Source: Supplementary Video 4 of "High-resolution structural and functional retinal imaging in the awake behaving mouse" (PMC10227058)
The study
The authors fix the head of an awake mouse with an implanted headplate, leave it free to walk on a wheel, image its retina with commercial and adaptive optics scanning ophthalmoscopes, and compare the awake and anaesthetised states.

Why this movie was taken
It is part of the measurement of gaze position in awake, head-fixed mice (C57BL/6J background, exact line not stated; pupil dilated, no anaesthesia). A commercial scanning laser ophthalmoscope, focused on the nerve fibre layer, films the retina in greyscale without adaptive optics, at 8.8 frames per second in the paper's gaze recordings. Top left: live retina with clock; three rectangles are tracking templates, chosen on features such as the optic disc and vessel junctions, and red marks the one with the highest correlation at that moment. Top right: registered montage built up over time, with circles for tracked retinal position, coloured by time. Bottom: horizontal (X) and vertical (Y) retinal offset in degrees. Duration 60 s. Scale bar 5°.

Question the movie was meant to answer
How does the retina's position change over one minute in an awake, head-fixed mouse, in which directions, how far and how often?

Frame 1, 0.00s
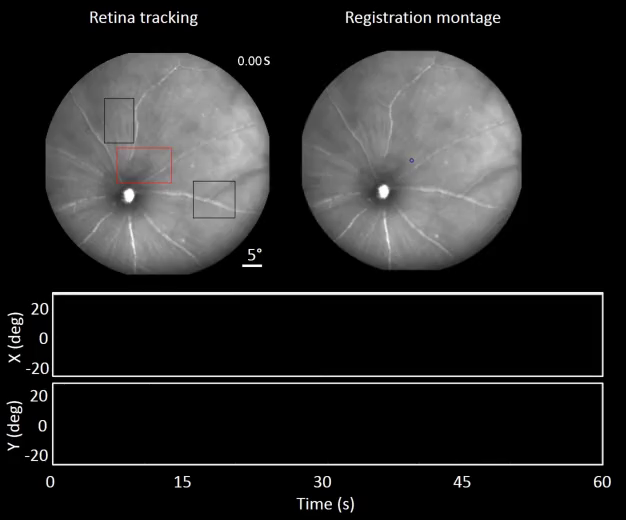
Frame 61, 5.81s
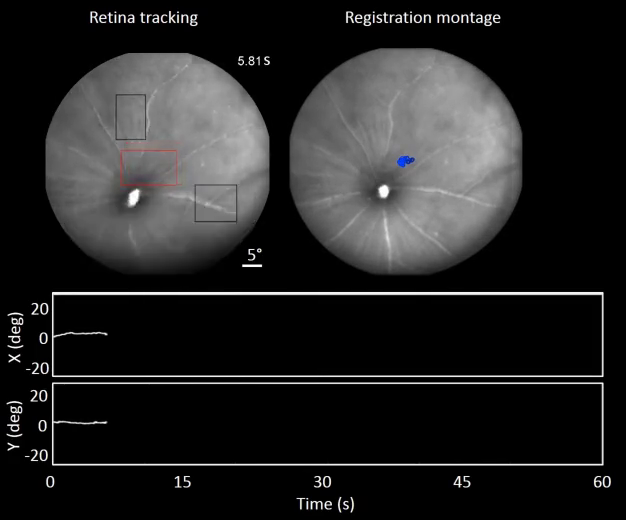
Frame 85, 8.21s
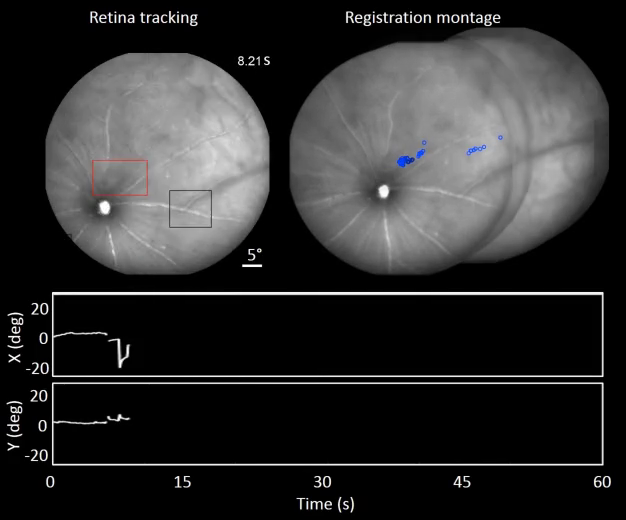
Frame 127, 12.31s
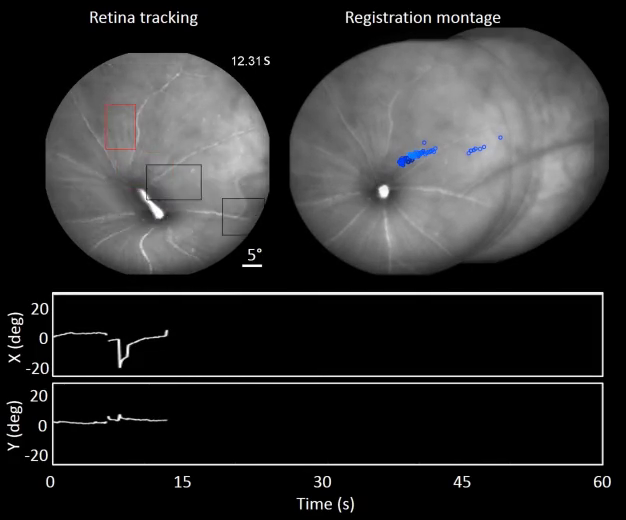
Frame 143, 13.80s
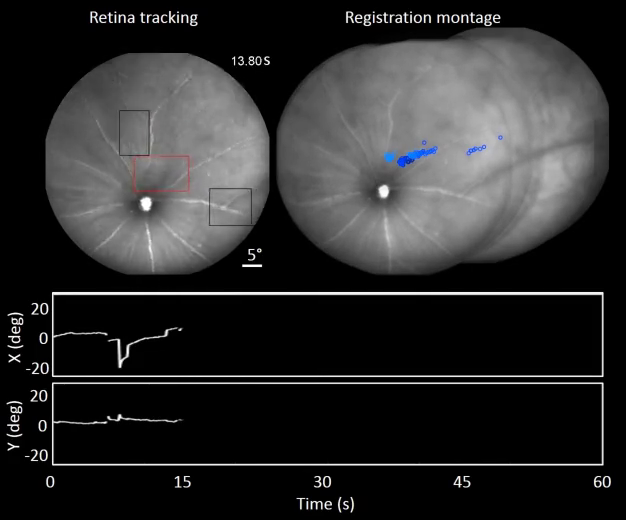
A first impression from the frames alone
Nearly every sizeable slow phase drifts to the same side, whatever the direction of the preceding saccade. Frames: slow X drift is positive at about 0-2 s, 8-12 s, 12.4-15 s, 20-27 s, 30.7-35 s, 40-43 s, 43-46 s, 46.6-49 s, 53-55 s, 56-57.5 s and 57.7-59 s. The four largest excursions (7.3, 19.8, 39.8, 56 s) go negative. After negative saccades the eye slides back, but after positive saccades (12.3, 43, 57.6 s) it glides onward. Knowledge: a leaky integrator around one centre recentres the eye, and slow drift one way with fast phases the other is the form of nystagmus. Inference: the pattern resembles a slow, irregular nystagmus from a standing optokinetic or vestibular bias, or a set point far to one side near +7°. Long flat holds near +8° favour the set point over a constant velocity bias.

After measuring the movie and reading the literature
Mouse eye creeps one way after every jump
In one minute from one awake mouse eye, all 15 slow movements between fast shifts or blinks went the same way, quickly at first and then slowing, which fits a lopsided settling of the eye better than a steady nystagmus, though the cause is untested.

What could not be tested comes first. There is one eye, one minute, and no second mouse, second eye, darkness or known nasal side. The result describes this recording, and its cause is open.

Between fast horizontal shifts the retina creeps one way. The pixels confirm it: 15 of 15 slow segments end further to the positive side than they began, with two templates that agree to 0.15 deg. The authors' own method figure shows the same creep in what appears to be the first ten seconds. The segments are not 15 saccades, though. Six follow blinks marked in Fig. S3, including the excursion near 56 s that the first reader took for a gaze shift. Among blink-free shifts, four positive ones are all followed by onward creep, and the two usable negative ones by backward creep. One positive shift is itself a partial return.

A nystagmus with a standing bias should keep moving. Here velocity starts at about 1-2 deg/s wherever the eye lands and mostly dies within seconds. A single resting position far to one side does better than constant velocity but leaves twice the error of a model in which each segment settles, with a shared time constant near 1.5 s, to its own level. That model also beats a separate straight line per segment with about equal freedom, and the ranking survives dropping early samples and splitting by blink or shift direction. Simulated set-point data were recognised, so the test could have failed.

Several measurements go against a pure settling account. One segment still moved at 0.76 deg/s after three seconds. Late drift is faster further from the positive end, and adding a slow leak improves the fit, so a set point probably contributes. Settling size hardly follows shift size (r=0.15), which speaks against a simple pulse-step mismatch. Vertical position relaxes too, as recovery from eyeball retraction would. The twenty-minute trace includes level or falling plateaus, so one-way creep is a tendency, not a rule.

There is also arithmetic: fast movements sum to +59 and -90 deg, so slow ones must be net positive. Large mouse datasets report larger nasal than temporal saccades in each eye. If negative is nasal here, the creep may be the slow counterpart of that known asymmetry. What would remain new is the brief one-signed settling after both blinks and shifts. I found no open mouse paper describing it, but the search was limited. Video 2 is the same recording and gives no replication.

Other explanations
1. Off-centre set point with a leaky integrator (the reader's preferred view): about 0.25 as main cause. FOR: late velocity falls toward the positive end (0.3, 0.1, 0.04 deg/s); Fig. 3a high plateaus are level or sag. AGAINST: twice the residual of the settling model. A constant bias on a leaky integrator is the same equation, so the proposed velocity-versus-position test would not separate them.
2. Recovery from blink or eyeball retraction: about 0.17. FOR: 6 of 15 segments follow blinks; 14 of 15 segments also relax the same way in Y. AGAINST: the same settling in segments with no dark frame (tau 1.74 vs 1.26 s; this split leaves 56.7 s in the undarkened group because its blink frame was skipped in decoding). Retraction without lid closure is not excluded.
3. Nystagmus from a standing vestibular or optokinetic bias: about 0.05. FOR: larger fast total on the other side. AGAINST: shared constant velocity fits worst of the moving models; long slow near-stops (34-39 s); blink-free positive shifts of 11-12 deg. No vestibular or visual manipulation was available.
4. Headplate creep or tracker artefact: about 0.03. AGAINST: restarts after each shift, then slows; two templates agree. No external head camera for this recording.
5. Arithmetic: net negative fast movement forces a net positive slow total. It explains the sum, not why 4 of 4 blink-free positive shifts go onward.

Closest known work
Nearest: PMC7284311 (opened by keyword). In mice, saccades away from the nose recentre the eye and saccades toward it carry it past centre, in free and head-restrained animals. Same: a fast-movement asymmetry within one eye about a mean. Differs: no post-shift settling in the passages read.
PMC10506534 (opened by keyword): head-fixed mice; nasal saccades more numerous (104,121 vs 91,037) and larger (7.10 vs 6.14 deg) than temporal. My inference: net slow drift must then be temporal. Not stated in the passages read.
PMC8747496 (opened by keyword): same monocular asymmetry, gone when both eyes are averaged.
PMC5050213 (opened by keyword): zebrafish larvae in the dark, exponential post-saccadic drift with direction-dependent time constants. Differs: centripetal, other species.
PMC3637181 (abstract only): human centripetal gaze drift.
Left as new: one-signed settling of about 1.5 s after both blinks and shifts of either direction, in one mouse eye.

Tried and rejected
Brightest-blob tracking failed by locking onto bright background; replaced. Video 2 as replicate: same recording. Video 3 pupil outline: whole-pixel, confounded. Nasal or temporal side: conflicting cues. Settling size against shift size or start position: weak. My first classification of 52.9 s as a saccade was wrong: Fig. S3 marks a blink. Searches found no direct mouse report of this settling; they cover open-access titles and abstracts only, so older mouse gaze-holding papers may be missed.

